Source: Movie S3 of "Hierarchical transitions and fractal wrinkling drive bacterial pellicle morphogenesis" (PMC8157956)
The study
The authors grow pellicles, communities of cells and extracellular matrix at a fluid interface, of Vibrio cholerae in wells of LB medium under a thin layer of mineral oil, and film how their shape changes with time and with the number of cells seeded.

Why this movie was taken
It is the low seeding density case (inoculum OD600 = 0.001), one of several densities compared. The strain is presumably the rugose parent used for all pellicle assays (vpvC W240R, raised cyclic di-GMP). The view is from above, at the liquid-liquid interface, at room temperature. Each frame is a focus projection: a vertical scan on a custom stereo microscope merged into one sharp image. No fluorescent reporter is mentioned for this movie; the blue-white tone is not described as a marker. The small round bright spots at the start are microcolonies. The printed clock (hours:minutes) runs from 20:00 to 47:40 h, which works out at about 20 min per frame. Scale bar 500 µm.

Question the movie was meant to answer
How does the surface form of a pellicle seeded at low density change over time, and where in the film do changes appear?

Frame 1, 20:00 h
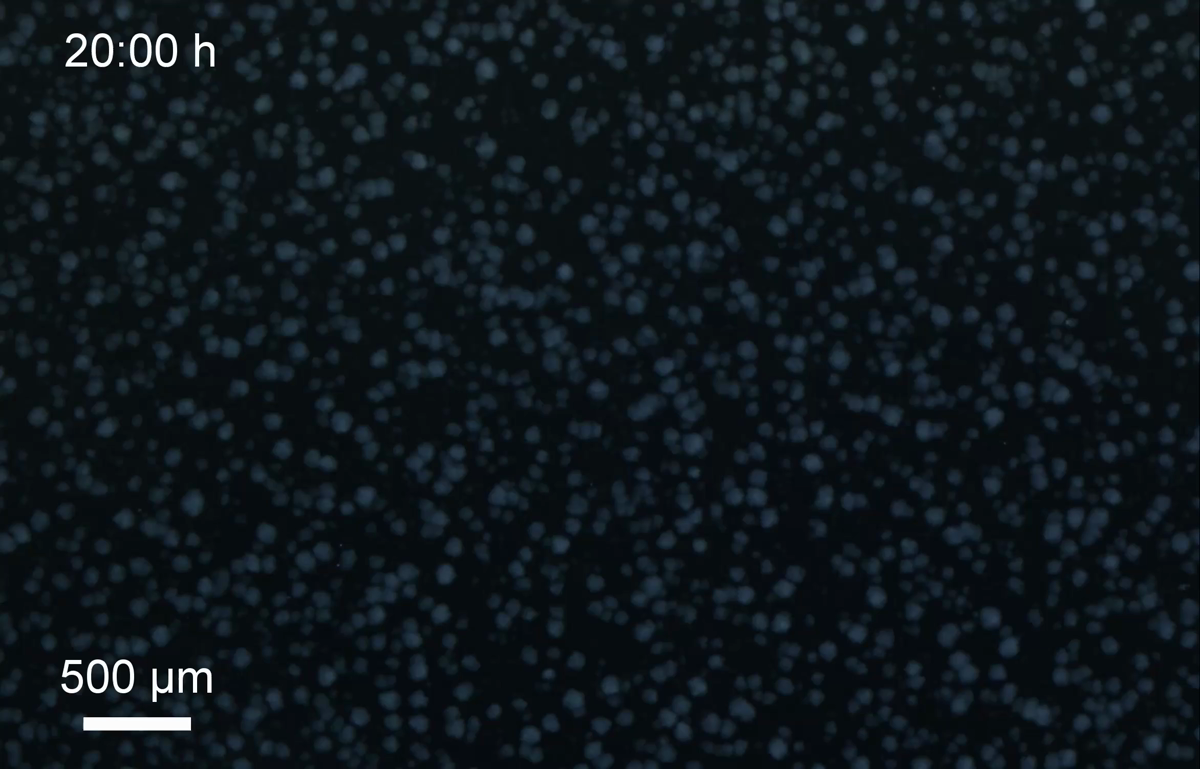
A Vibrio cholerae pellicle is a living sheet: cells divide at the interface between LB medium and oil, held together by a matrix they secrete. If this is the rugose parent, its raised cyclic di-GMP keeps matrix genes strongly on. In other work, the polysaccharide VPS forms the scaffold, RbmA links cells to one another and gives the matrix its elasticity, and RbmC and Bap1 act redundantly to hold rugose pellicles at this kind of interface (PMC9561665). Once cells form a continuous elastic film, further growth within a confined area can build compression that the film relieves by bending out of plane. Sparse seeding tests whether a film assembled from well-separated founders changes shape uniformly or at particular sites, such as the seams between colonies.

At 20 h the population is still a scatter of discrete microcolonies, mostly about 50–90 µm across, so no continuous sheet yet spans the interface to carry stress over long distances. Each compact cluster probably descends from one or a few founders whose daughters stayed bound in matrix. Their range of sizes suggests unequal arrival or growth times, although some fainter ones may lie deeper. Some neighbours already touch in pairs and short chains, but dark gaps separate most; these gaps could still hold single cells too sparse to scatter visible light.

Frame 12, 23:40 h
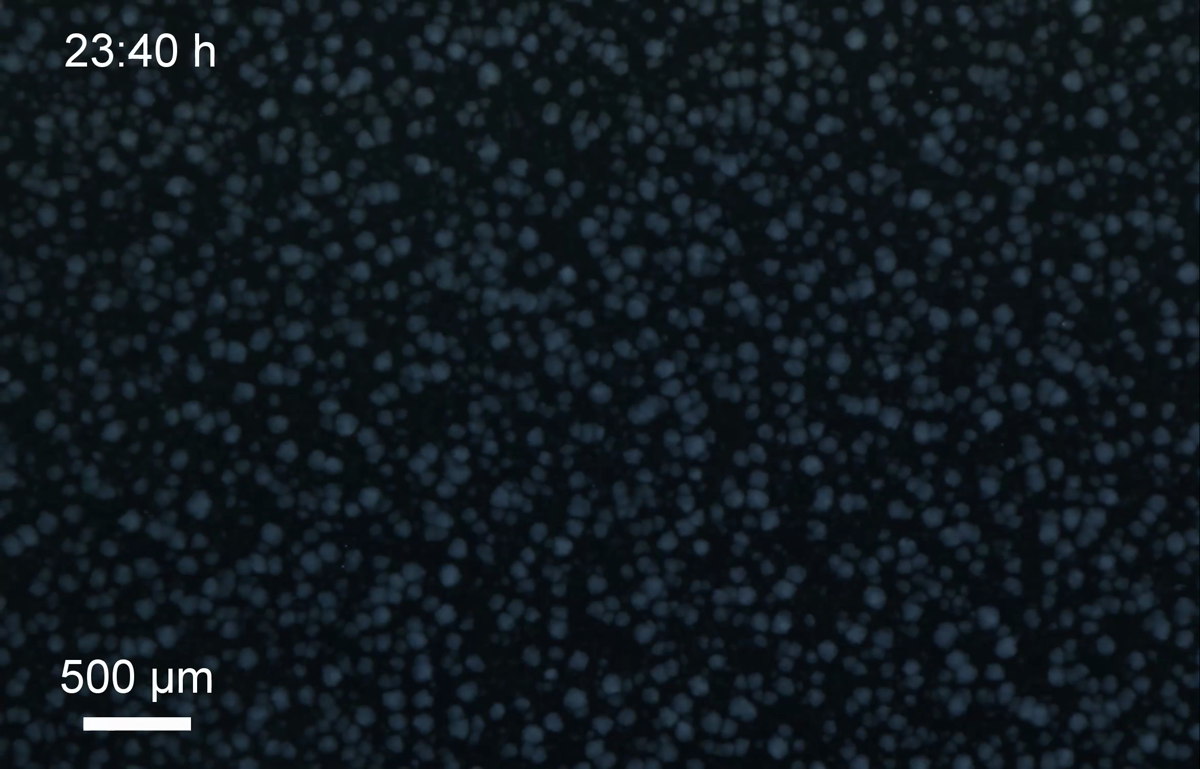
The pellicle is still in its colony-filling stage: cells are adding to many separate clusters rather than deforming a shared sheet. Small, faint microcolonies now dot gaps that looked empty at 20 h, which fits the earlier suggestion that those gaps held sparse cells. They probably come from late-attaching or slow-starting founders, though some may be clusters rising from the medium. Established colonies keep their identities and neighbours and widen by about 5–7%, roughly 3–5 µm, so coverage rises only from about 29% to 33%. That modest widening could supply much of the gain, with newcomers adding the rest, although colonies that scatter more light would also look wider. Daughters may also be building downward into the LB, which a top view cannot measure, or nutrients or oxygen may be slowing growth.

Colonies near the two sides have shifted inward by roughly 20–35 µm, with little rearrangement among neighbours. Spacing shrinks by about 1.2% along one axis and 0.7% along the other while the colonies themselves widen, so a magnification change alone is unlikely; a changing interface shape or weak capillary attraction could do this. No ridges or folds have appeared, consistent with a film still too discontinuous to store compression.

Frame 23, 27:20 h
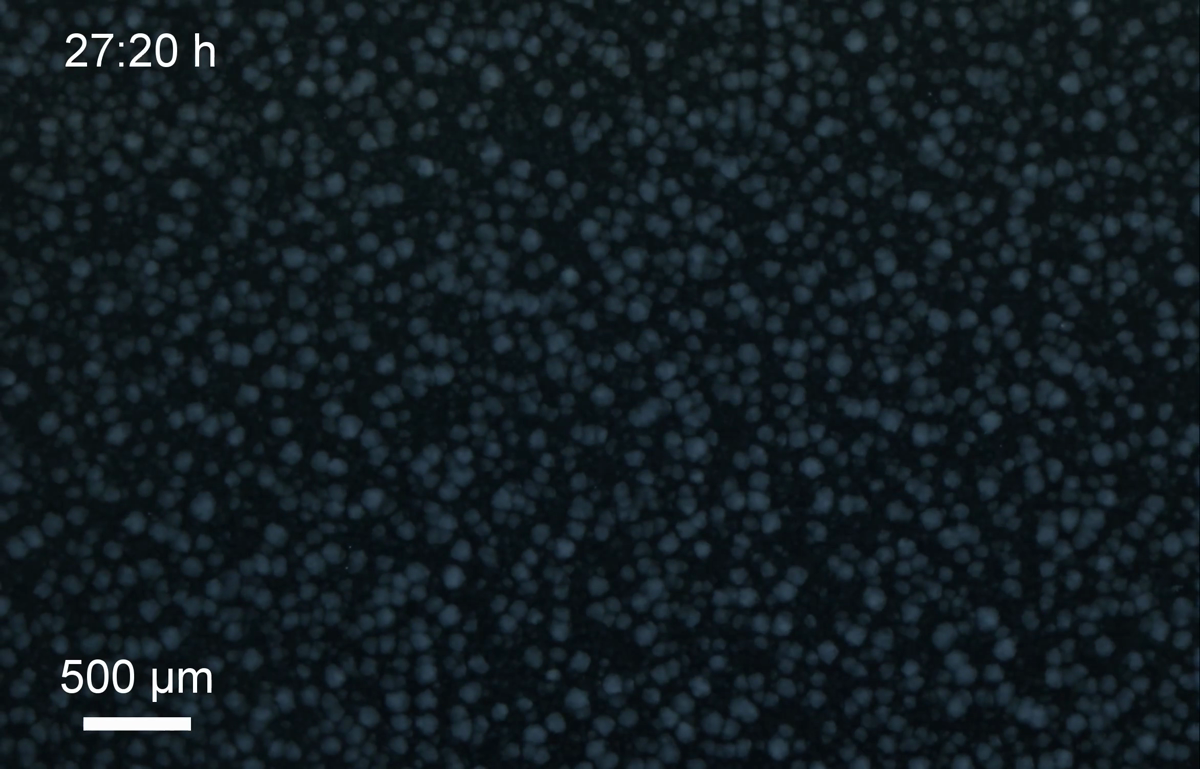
The pellicle is still filling in, with cells multiplying mainly between the established microcolonies. The gaps hold more small, faint clusters than at 23:40, and some have taken on a weak haze, so the contrast between colonies and gaps is falling. The haze probably comes from cells and matrix accumulating at the interface, although cells growing in the LB below or drifting illumination could add to it. The large colonies barely widen and stay recognisable, so a seam between two of them may often contain younger, thinner growth rather than a direct junction.

Colonies on one side have moved inward by another 15–30 µm, those opposite by only about 5–10 µm, and neighbours keep their order. This unevenness makes a simple magnification change centred on the view less likely, but a slowly changing or tilting interface still fits. Local contraction is not shown. With no ridges or folds, the film gives no sign yet of relieving compression.

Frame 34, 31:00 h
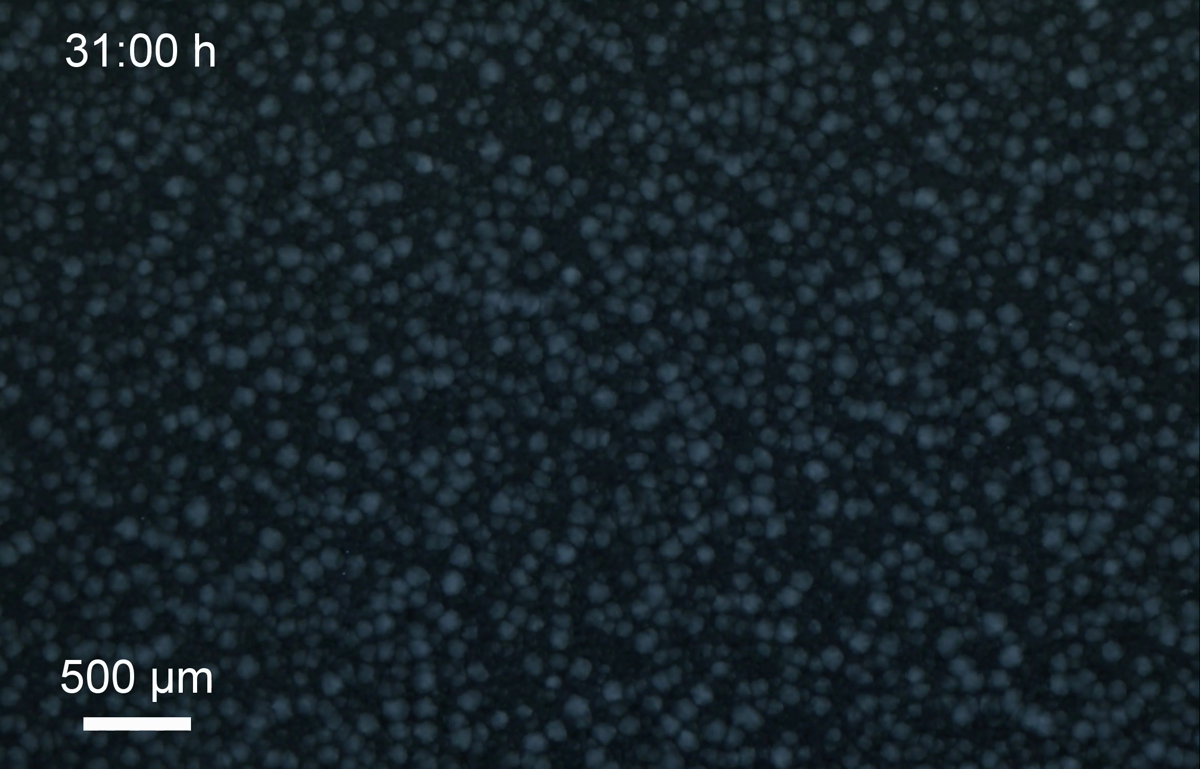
The pellicle is closing its gaps: cells and matrix are probably accumulating as a thin layer between microcolonies that barely widen. The haze first seen at 27:20 h has spread to most gaps, with fine grains and many small clusters in it, so colonies stand out less. In other work on this organism a second layer of microcolonies fills the interface between the first before the film wrinkles (PMC9561665), which fits. Turbidity in the LB below could still contribute. If the haze is interfacial growth, the sheet becoming continuous is a patchwork of thick colonies joined by thinner, younger material.

Mainly in the second half of the interval, colonies move outward from near the centre of view in all directions, by about 20–45 µm toward the edges, keeping their neighbours. Their spacing grows by about 1.5% along one axis and 2.1% along the other, nearly 4% in area. This reverses the earlier inward drift, so sustained contraction or capillary attraction now looks less likely. A magnification change would stretch both axes equally, so the film is probably spreading in plane as cells and matrix are added, although a shifting or tilting interface could contribute. No ridges or folds appear, so any compression is presumably still too weak to buckle the film.

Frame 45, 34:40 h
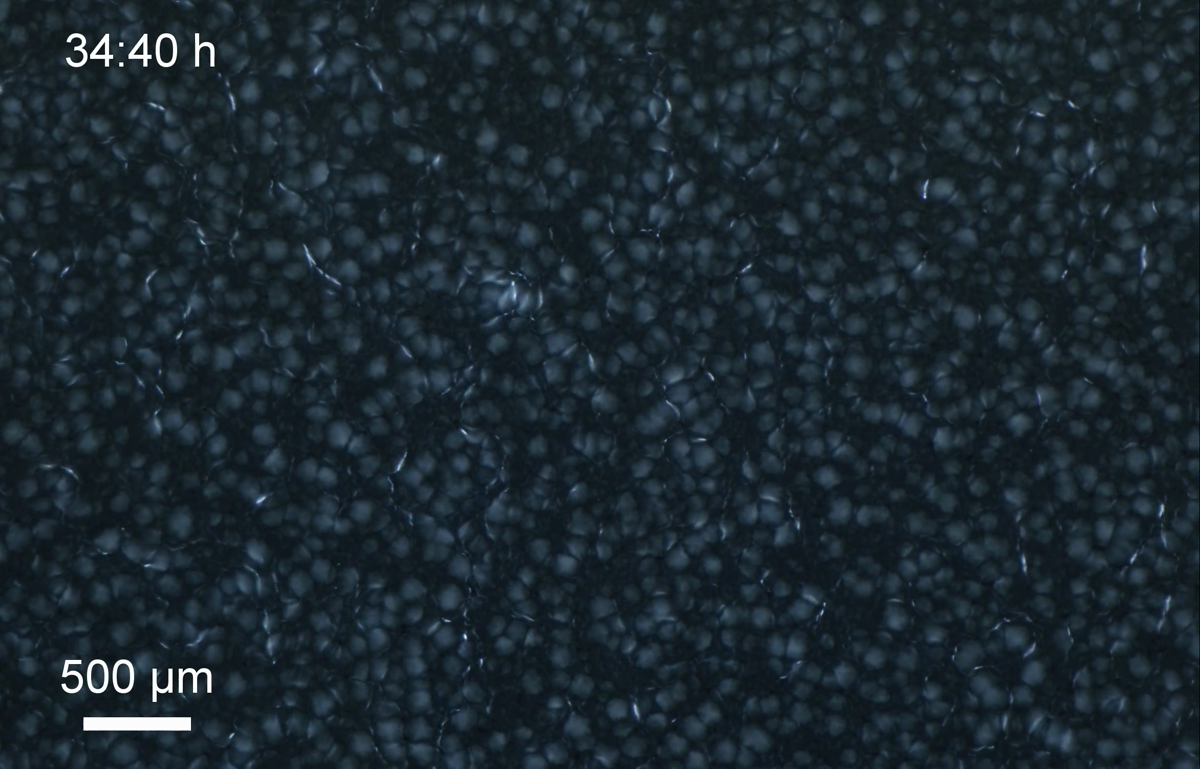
The pellicle now behaves as a connected sheet: it first spreads in its own plane and then begins to bend out of it. Spacing between microcolonies grows by about 5–6% along both axes, roughly 10% in area, carrying colonies near the sides outward by up to about 125 µm. Up to about 33:40 h the colonies themselves do not measurably enlarge, so most of the added width lies in the gaps, probably as new cells and matrix; a rising interface seen at higher magnification would have enlarged both.

The first deformations are thin creases in the narrow spaces between microcolonies, often curving along colony borders. A crowded cluster left of centre changes first, brightening from about 31:20 h and creased by 32:20 h. A few isolated creases follow, are scattered across the film by 33:20 h and multiply quickly after 34:00 h, some lining up into broken chains a few hundred micrometres long. Spreading peaks near 33:00 h and slows as creases multiply, as if further growth now goes partly into bending.

Growth against neighbouring film probably built up compression until it passed a buckling threshold, first at weak sites and within about two hours nearly everywhere. Seams are likely the thinner, softer places to fold. Sharper shading on colony flanks suggests that they tilt or dome too. Oblique lighting may hide some creases, and cracks or matrix deposits at seams remain possible.

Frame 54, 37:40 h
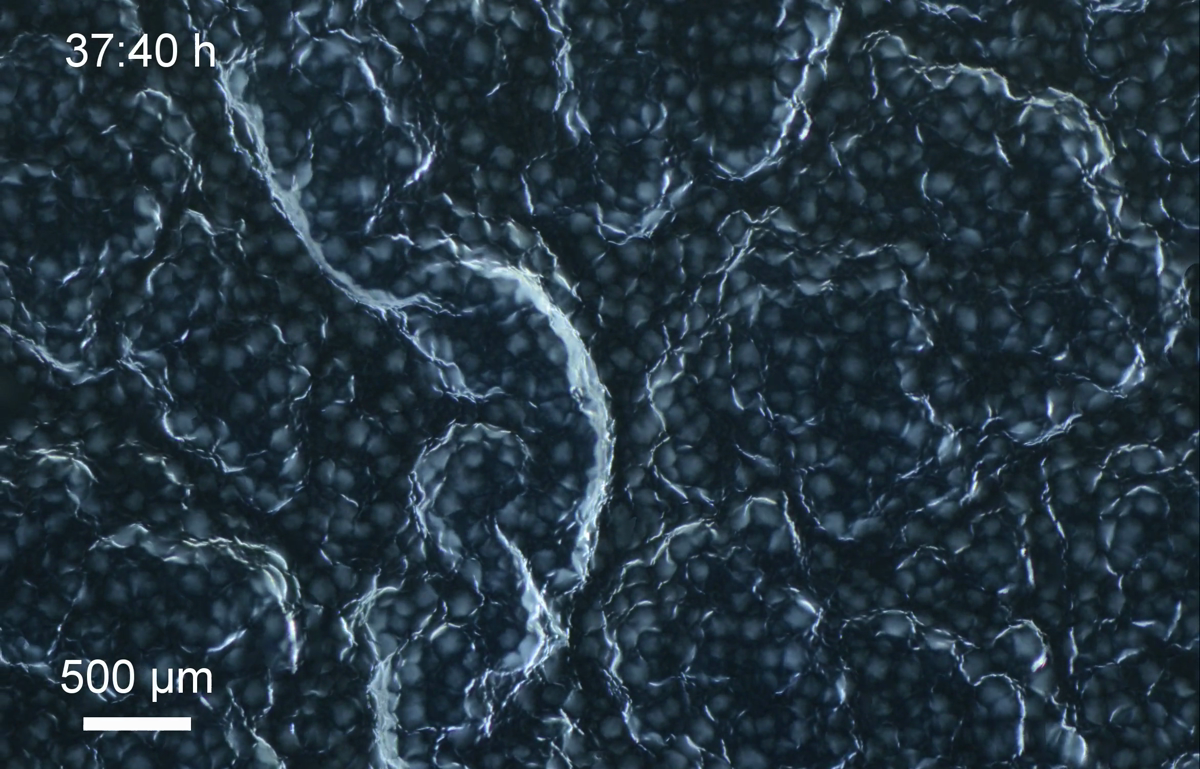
The pellicle is concentrating its out-of-plane bending into a few long curved ridges, so it now carries stress across many colonies. The short seam creases of 34:40 h were mostly early segments of these ridges. By 35:20 h they form dotted arcs, and from 36:00 h they fuse into continuous bands, the largest about 2 mm long and 100–150 µm wide. The cluster that brightened first lies on that main arc, and may have been a weak spot that seeded it.

Film on both sides now moves toward the main arc, by roughly 60–110 µm on its left and 30–65 µm on its right. Flat lanes about 1.4 mm apart across the arc come some 100–115 µm closer, so the fold is probably taking up neighbouring film as well as growing. This replaces the outward spreading of the previous hours along that direction. Microcolonies in the main arc first tilt as separate facets, then lose their outlines in a smooth flank, while those between ridges stay recognisable. Cracks or matrix deposits now look less likely.

Continued growth probably feeds excess area into the softened ridges, relieving neighbouring film. Thin sheets on liquid are known elsewhere to localise compression in this way. Whether these ridges point into oil or LB cannot be read from above.

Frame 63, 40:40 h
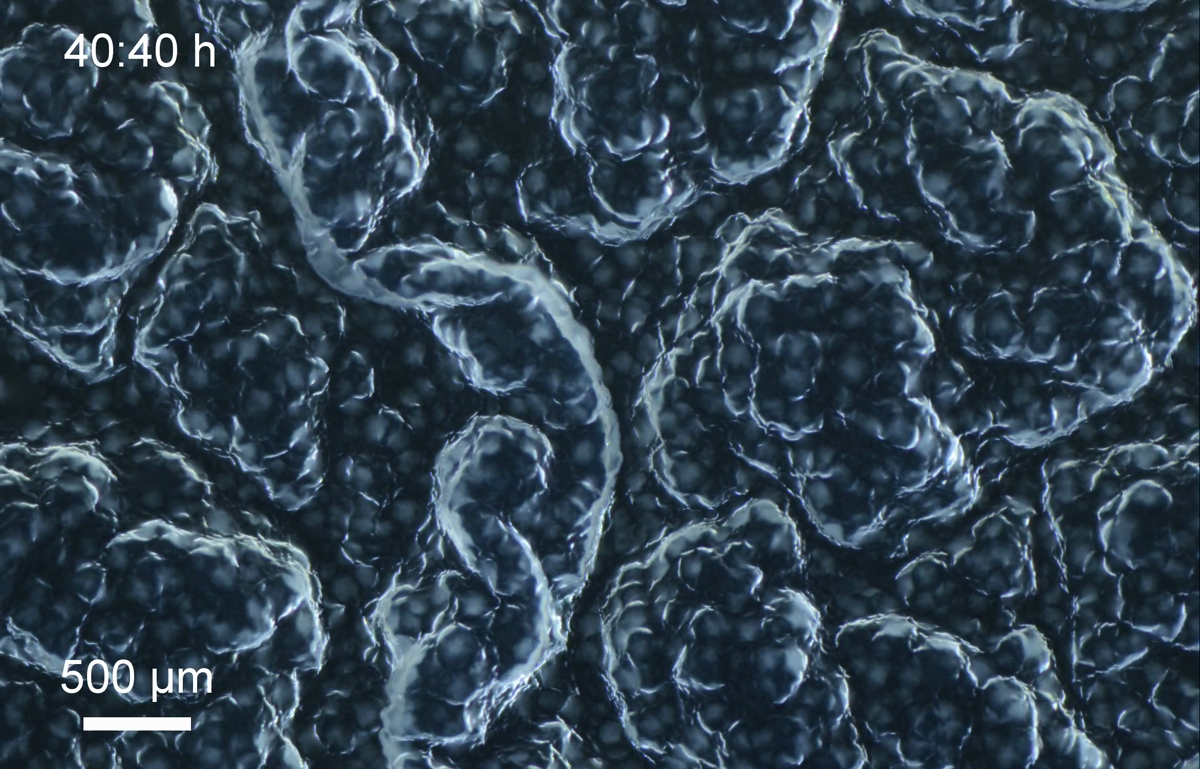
The pellicle is organising its ridges into borders around whole patches of film, so bending now divides the sheet into lobes mostly about 0.5–1.5 mm across, the largest near 2 mm. Broken arcs lengthen and join, and by about 39:20 h many patches are nearly closed, with ridges meeting along the left shoulder of the main arc. Several "ridges" from 37:40 h now look more like the steep rims of raised or sunken lobes than free-standing bands.

Relief deepens steadily, mostly along existing creases. The main arc's glittering facets merge into a smooth wall without visible microcolonies, while lanes between lobes keep theirs. Shorter creases also sharpen inside lobes, suggesting that rim bending has not released all the compression.

The convergence on the main arc continues but becomes one-sided. Film to its left shifts toward it by roughly 80–140 µm, and the hooked lobe closes in on it, while film on the other side now moves mostly less than 40 µm. Lanes across the arc lose another 70–110 µm of separation. The arc is probably still drawing in neighbouring film as it folds, although tilting of whole lobes could contribute.

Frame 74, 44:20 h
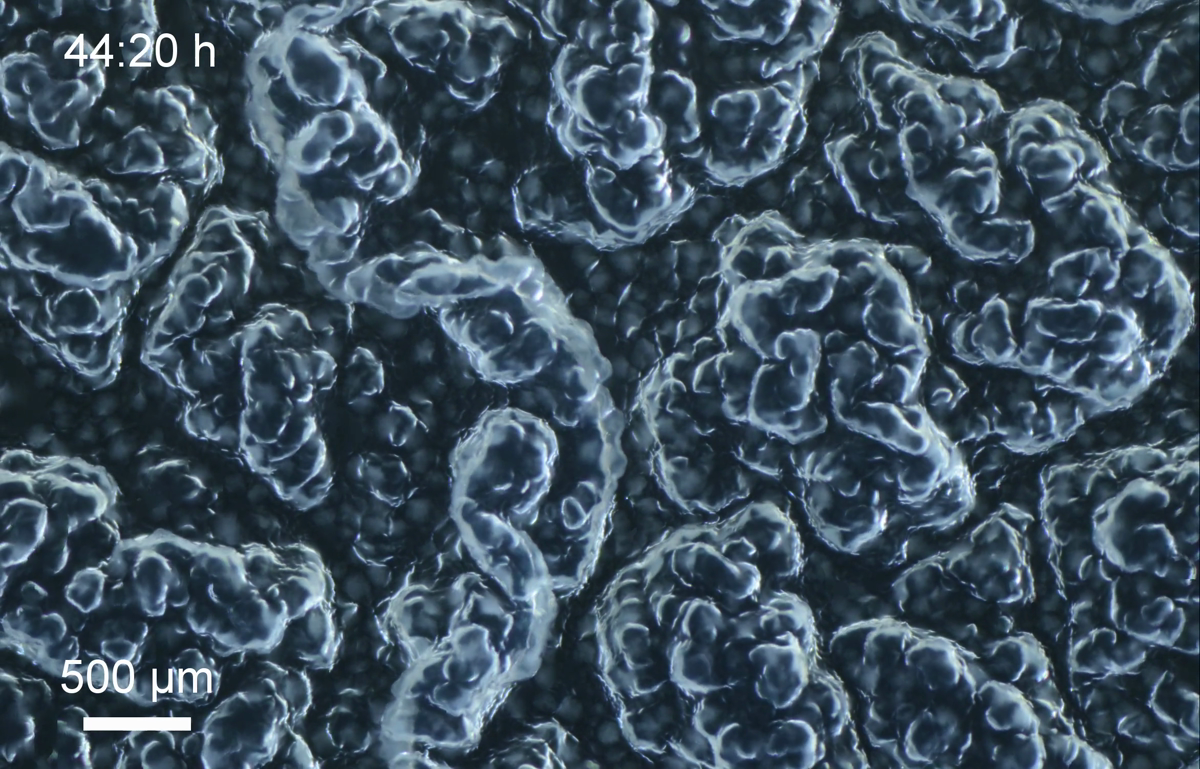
The pellicle now puts most of its excess area into a second, smaller level of bending inside lobes whose borders move little. Creases that crossed the lobes at 40:40 h sharpen, curve and join, closing the first rings by about 41:40 h and dividing most lobes by 44:20 h into rounded bumps roughly 130–380 µm across. Most bumps span several founding microcolonies, so seams may guide the creases while film stiffness and thickness set their spacing. Continued growth against borders already bent probably drives this repeated buckling, though slow infolding of neighbouring film could also supply area. In other work at higher seeding density, V. cholerae lacking RbmA form ridges but not such finer wrinkles (PMC9561665), so this level may depend on that cell-linking matrix protein.

The main arc's wall, smooth earlier, becomes puckered and broader, so the fold itself now seems to be compressed. Film to its left still moves toward it, but mostly by about 30–75 µm, while the hooked lobe tightens. Lanes between lobes mostly stay flat with visible microcolonies, although a few small rings close in the lane beside the hook. Deformation is therefore strongly localised, and whether the bumps point up or down remains unclear.

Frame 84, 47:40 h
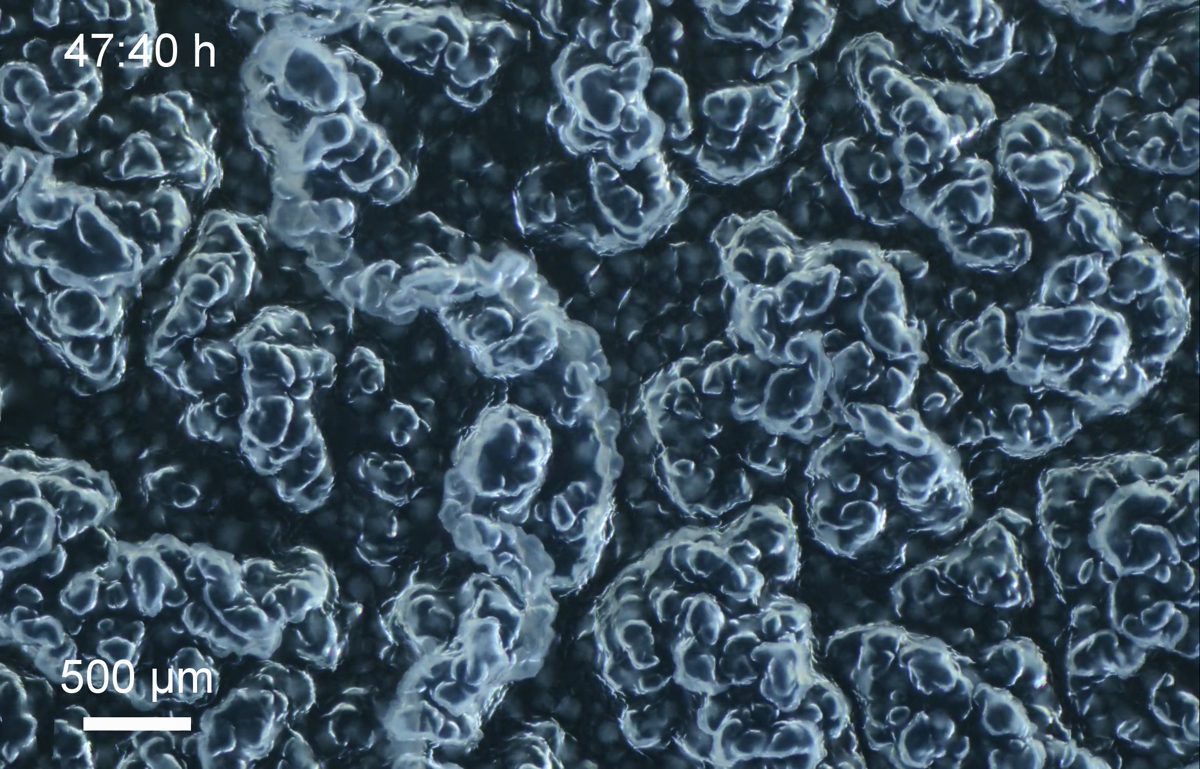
The pellicle keeps deepening and subdividing folds it has already made, without starting new long ridges. Inside lobes, broad bumps gain waists and sharper rims. In the lobe to the right of the main arc, an inner pocket narrows to a slit as its two walls move roughly 90 µm closer, and in the upper-right lobe the inner limb pinches into rounded parts joined by a narrow neck. Puckers on the main arc's wall, first seen at 44:20 h, grow into a beaded relief along much of its length, including the narrow neck below the upper lobe. The change is gradual, with no burst like the one at onset.

This finer bending of larger folds probably means that growth still adds area, or that packed lobes squeeze their own walls. Where walls meet, matrix might glue them, but adhesion cannot be seen. Film left of the arc mostly moves 30 µm or less, and lanes across the arc come no more than about 25 µm closer, so drawing in of neighbouring film has nearly stopped. Many lanes stay comparatively flat with visible microcolonies, though a few open creases in them close into small isolated rings. Deformation remains concentrated in the lobes and their walls.

